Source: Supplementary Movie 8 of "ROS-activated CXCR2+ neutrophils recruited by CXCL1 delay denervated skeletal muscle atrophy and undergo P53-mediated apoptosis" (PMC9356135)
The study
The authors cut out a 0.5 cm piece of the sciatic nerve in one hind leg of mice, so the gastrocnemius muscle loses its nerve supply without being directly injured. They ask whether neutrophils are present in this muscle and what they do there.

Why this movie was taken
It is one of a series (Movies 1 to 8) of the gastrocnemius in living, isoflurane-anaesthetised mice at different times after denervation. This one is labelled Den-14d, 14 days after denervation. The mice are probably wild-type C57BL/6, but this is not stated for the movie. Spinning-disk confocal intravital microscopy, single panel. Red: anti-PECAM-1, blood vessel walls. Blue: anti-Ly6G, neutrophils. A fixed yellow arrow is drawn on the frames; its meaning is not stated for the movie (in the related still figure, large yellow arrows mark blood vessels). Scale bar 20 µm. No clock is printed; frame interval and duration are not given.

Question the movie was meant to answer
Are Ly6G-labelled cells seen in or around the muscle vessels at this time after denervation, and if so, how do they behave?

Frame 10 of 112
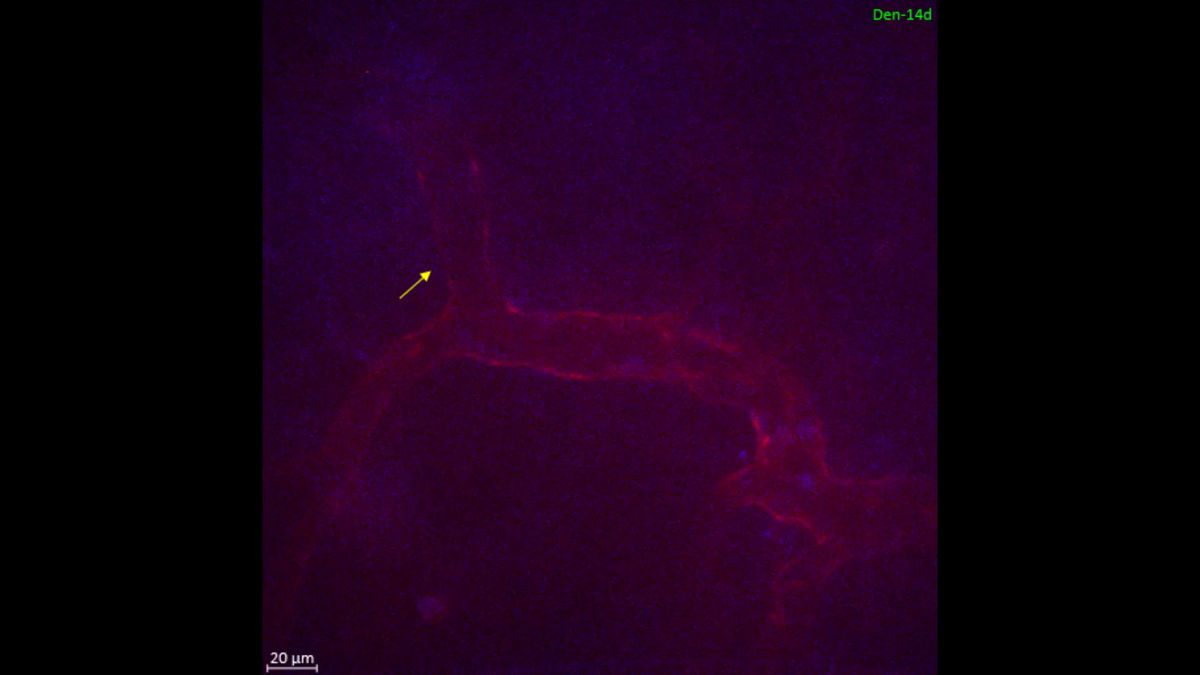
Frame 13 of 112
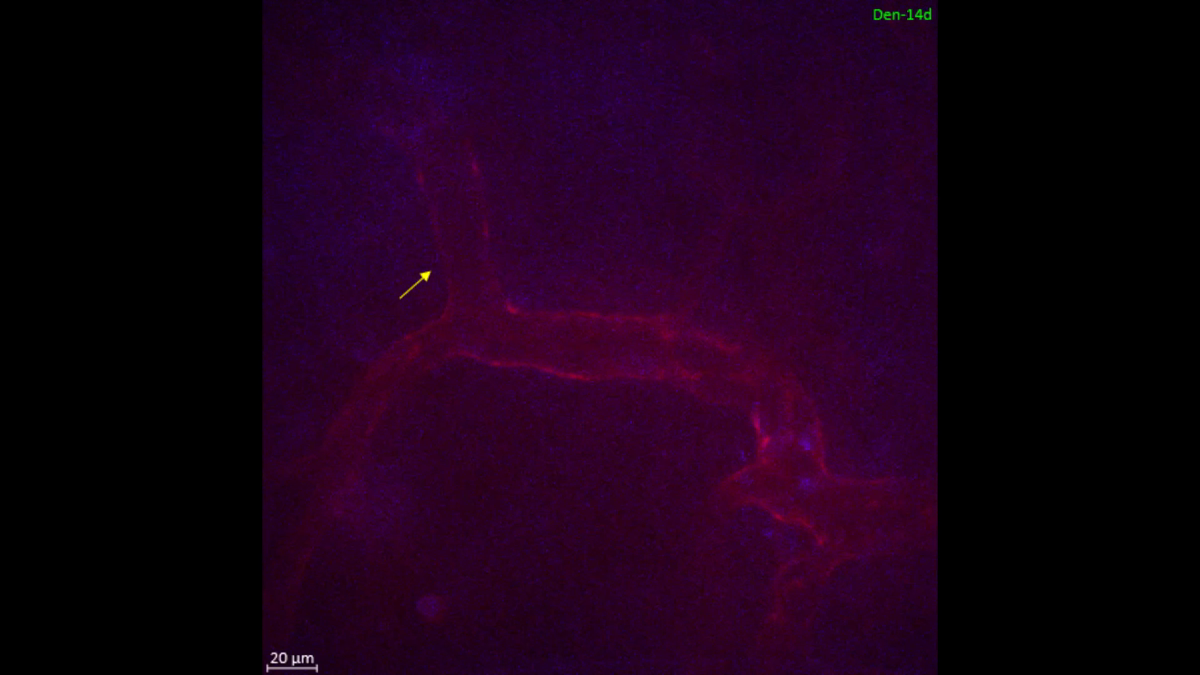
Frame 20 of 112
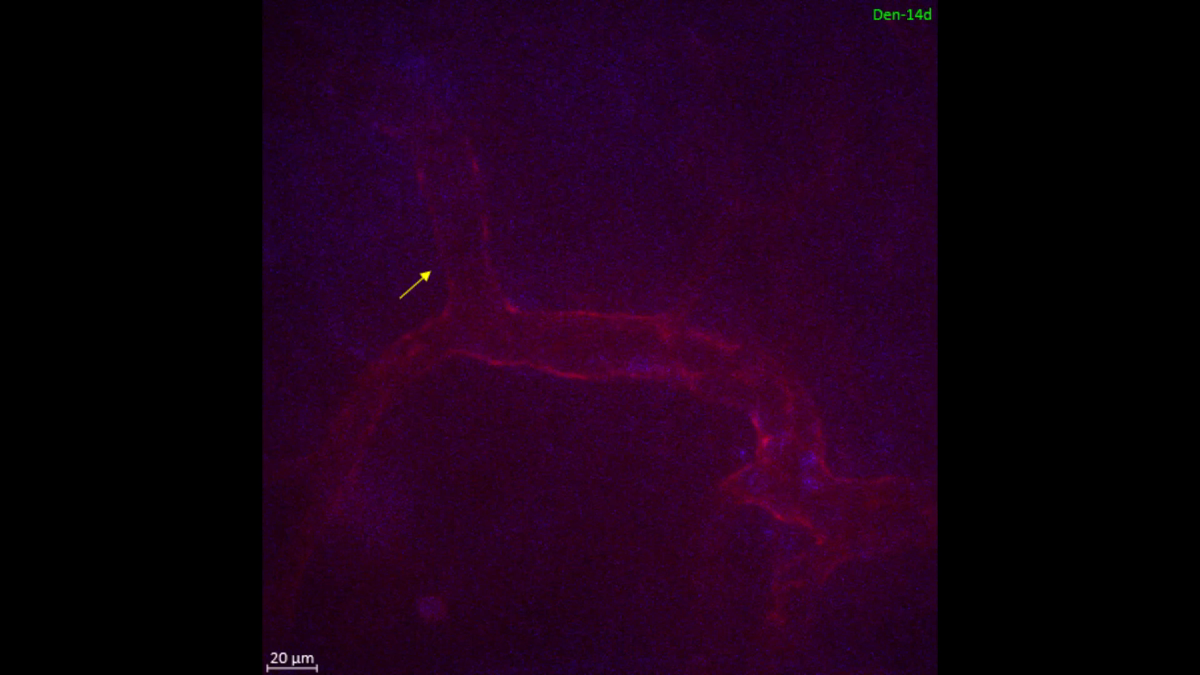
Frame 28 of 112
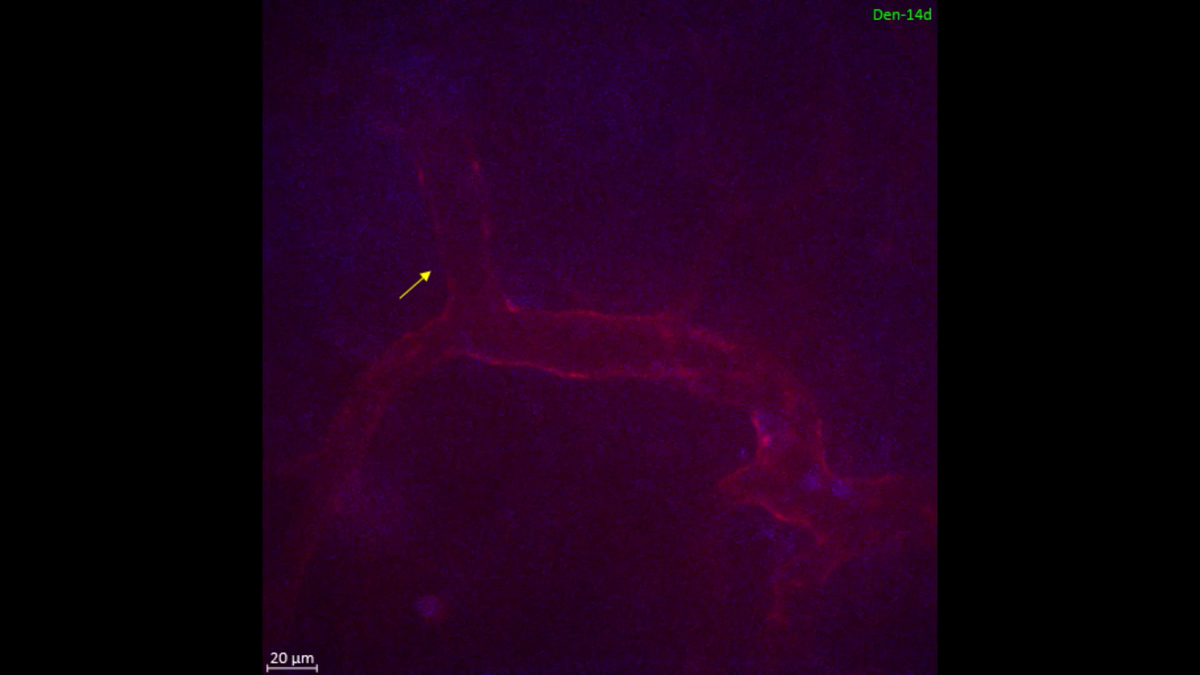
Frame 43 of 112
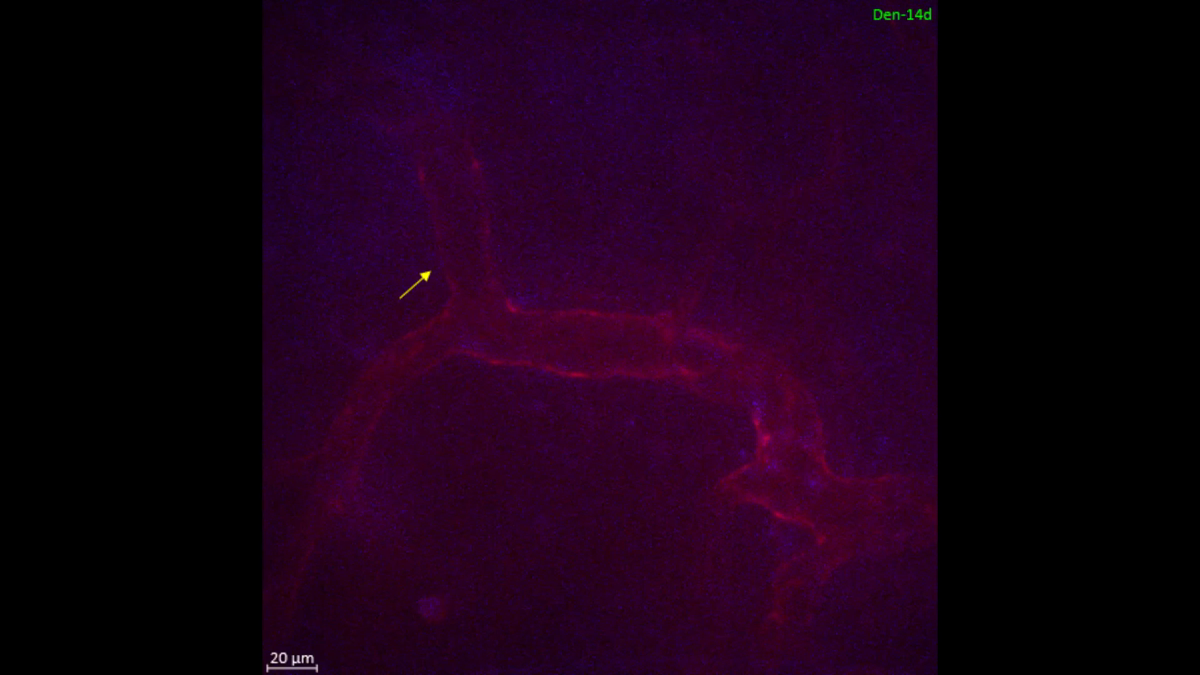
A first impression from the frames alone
Neutrophils slow in one fixed zone of the venule, then let go. Seen: bodies cross the middle segment in long steps (frames 35, 67-73, 95-98), but at the bend and junction they shorten to a few µm or pause. Several then move on into the side branch (28-29, 70-73, 98-102). Different cells slow at the same place, so the site matters as well as the cell. Known: postcapillary venules can capture neutrophils reversibly through selectins and integrins, and curves and junctions can have low or disturbed shear. Inference: this is a local adhesive or low-shear niche without visible emigration, and may be a sampling stage in muscle that was not directly injured. Travel is always toward the outlet, so flow-pushed slow rolling competes with true crawling.

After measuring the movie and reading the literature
Neutrophils slow and bunch at one vessel bend
In one small vein of a muscle that lost its nerve two weeks earlier, 9 of 14 tracked neutrophils crept slowly along the wall at a bend and junction while 10 of 12 tracks in the straight part moved faster, but what slows them, and whether losing the nerve matters, was not tested.

What could not be tested comes first: blood flow in this field, adhesion molecules, innervated muscle and real time are all missing, so the cause of the slowing and any link to denervation stay open.

Neutrophils (Ly6G, blue) drift one way along a vein about 20 µm wide, 14 days after nerve section. The first reader said they cross the middle in long steps, slow at the bend and junction, then let go. The slowing is supported; the letting go is weak.

About every third frame is a repeat, leaving 74 real images. With near-static spots removed, 9 of 14 tracks at the bend and junction have median steps of 3.5 µm or less, and 10 of 12 in the middle have 7.1 µm or more (p=0.013). Pooled steps are 2.7 and 8.9 µm. Cells are 2.1 times denser at the bend without static spots, and injected blobs of known speed are read correctly in both zones.

Several results cut the other way. One of three image shuffles gives the same speed ratio, so the ratio alone is no proof; the number of links and the small bend step do exceed the shuffles. Space-time correlation finds slow downstream motion at the bend but no clean middle speed. Five of 14 bend tracks are fast. Of 5 cells followed across both zones all step less at the bend, but only 1 becomes slow. Moving cells creep: one clear pause was found. Two slow tracks lie in the straight part, so the zone is not unique. Among 6 tracks reaching the outlet 4 speed up, but only two of the six had been slow, and one of those speeds up. Frames 26-29 and 98-102 fit release by eye.

The best reading is slow rolling pushed by flow and braked where the vein bends and meets another lumen, with or without a stickier wall. Apparent width rises just before the zone, yet the straight part is nearly as wide, so width alone is not enough. A focal plane grazing the vessel roof may add to it.

No other movie was tracked. At 6-12 h and 3 d, persistent neutrophils line bends and straight stretches alike.

The paper says cells rolled, crawled and accumulated, and Fig. 3 puts two arrowheads at this bend and junction; no speed by location was found. Site-set leukocyte capture is known in vivo after vessel expansions and in vitro. Surgical exposure can itself provoke rolling (established knowledge). This is one vessel, a case of a known kind.

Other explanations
1. Local adhesive patch added to geometry: about 35% as a contributor (overlaps the main reading). For: slow and fast cells coexist at the same axial position. Against: fast and slow streamlines give the same; no label or blockade.
2. True crawling: about 10%. For: 1-3 µm steps. Against: motion is downstream (correlation peak +1.2-1.5 µm). My linker allowed at most 8 px backward, so short upstream excursions were not tested well.
3. Focus or en-face effect, the plane grazing the vessel roof so more wall-bound cells are seen at the bend: about 25% as a contributor. For: PECAM lines cross the lumen there. Against: middle-segment cells also run along in-focus walls.
4. Foreshortening by a diving vessel: <5%; a threefold drop needs about 70 degrees of tilt, which would leave focus (inference).
5. Linking bias: contributes; one of three shuffles gives the same ratio (3.4). Against it as the whole story: injected-speed controls, link counts, density.
6. Static bleed-through or arrested bodies: contributes; density ratio falls from 3.8 to 2.1 when removed.
7. Denervation-specific sampling stage: about 5%; untestable here.

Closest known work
Nearest: PMC6008471 (opened). In inflamed pial vessels in vivo, adherent leukocytes sit preferentially after local vessel expansions. Same: site-set capture linked to geometry. Differs: brain, stable adhesion, mostly microfluidics. Left as new: only this instance, slow creeping at a bend/junction in one vein of denervated muscle.
PMC2740820 (opened): white cells marginate best just downstream of channel expansions, in vitro.
PMC6107195 (opened): leukocyte-like cells favour the inner wall of a curved model; here the outer wall and corner are slower, and that model is 2 mm wide at Reynolds number 543, so it does not transfer.
PMC4010495 (opened): rolling and adherent leukocytes in quadriceps venules after exercise with resting controls; no site-by-site speeds seen in the passages read.
Search listings only, not opened: PMC6828708 (neutrophils adhere at distinct microvascular sites), PMC6503071 (heterogeneous wall shear in modelled networks).

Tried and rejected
Plain kymograph: dominated by static spots, not used for speeds. Zone table including static tracks: overstated the slowing (1.6 µm at 380-430 px), replaced by a check. Links >27 µm dropped as doubtful. Time-reversed linking finds fewer bend links (59 vs 99), within the shuffle range, as expected for one-way motion. Space-time correlation does not resolve a clean middle speed. A conserved density-times-speed flux holds only with static spots included (about 1.9 vs 1.3 without), so not claimed. 'Most cells then let go', written in my first version, was withdrawn: the counts do not support it. First run on other movies ran out of memory, redone in a check with the first 120 frames of M4.

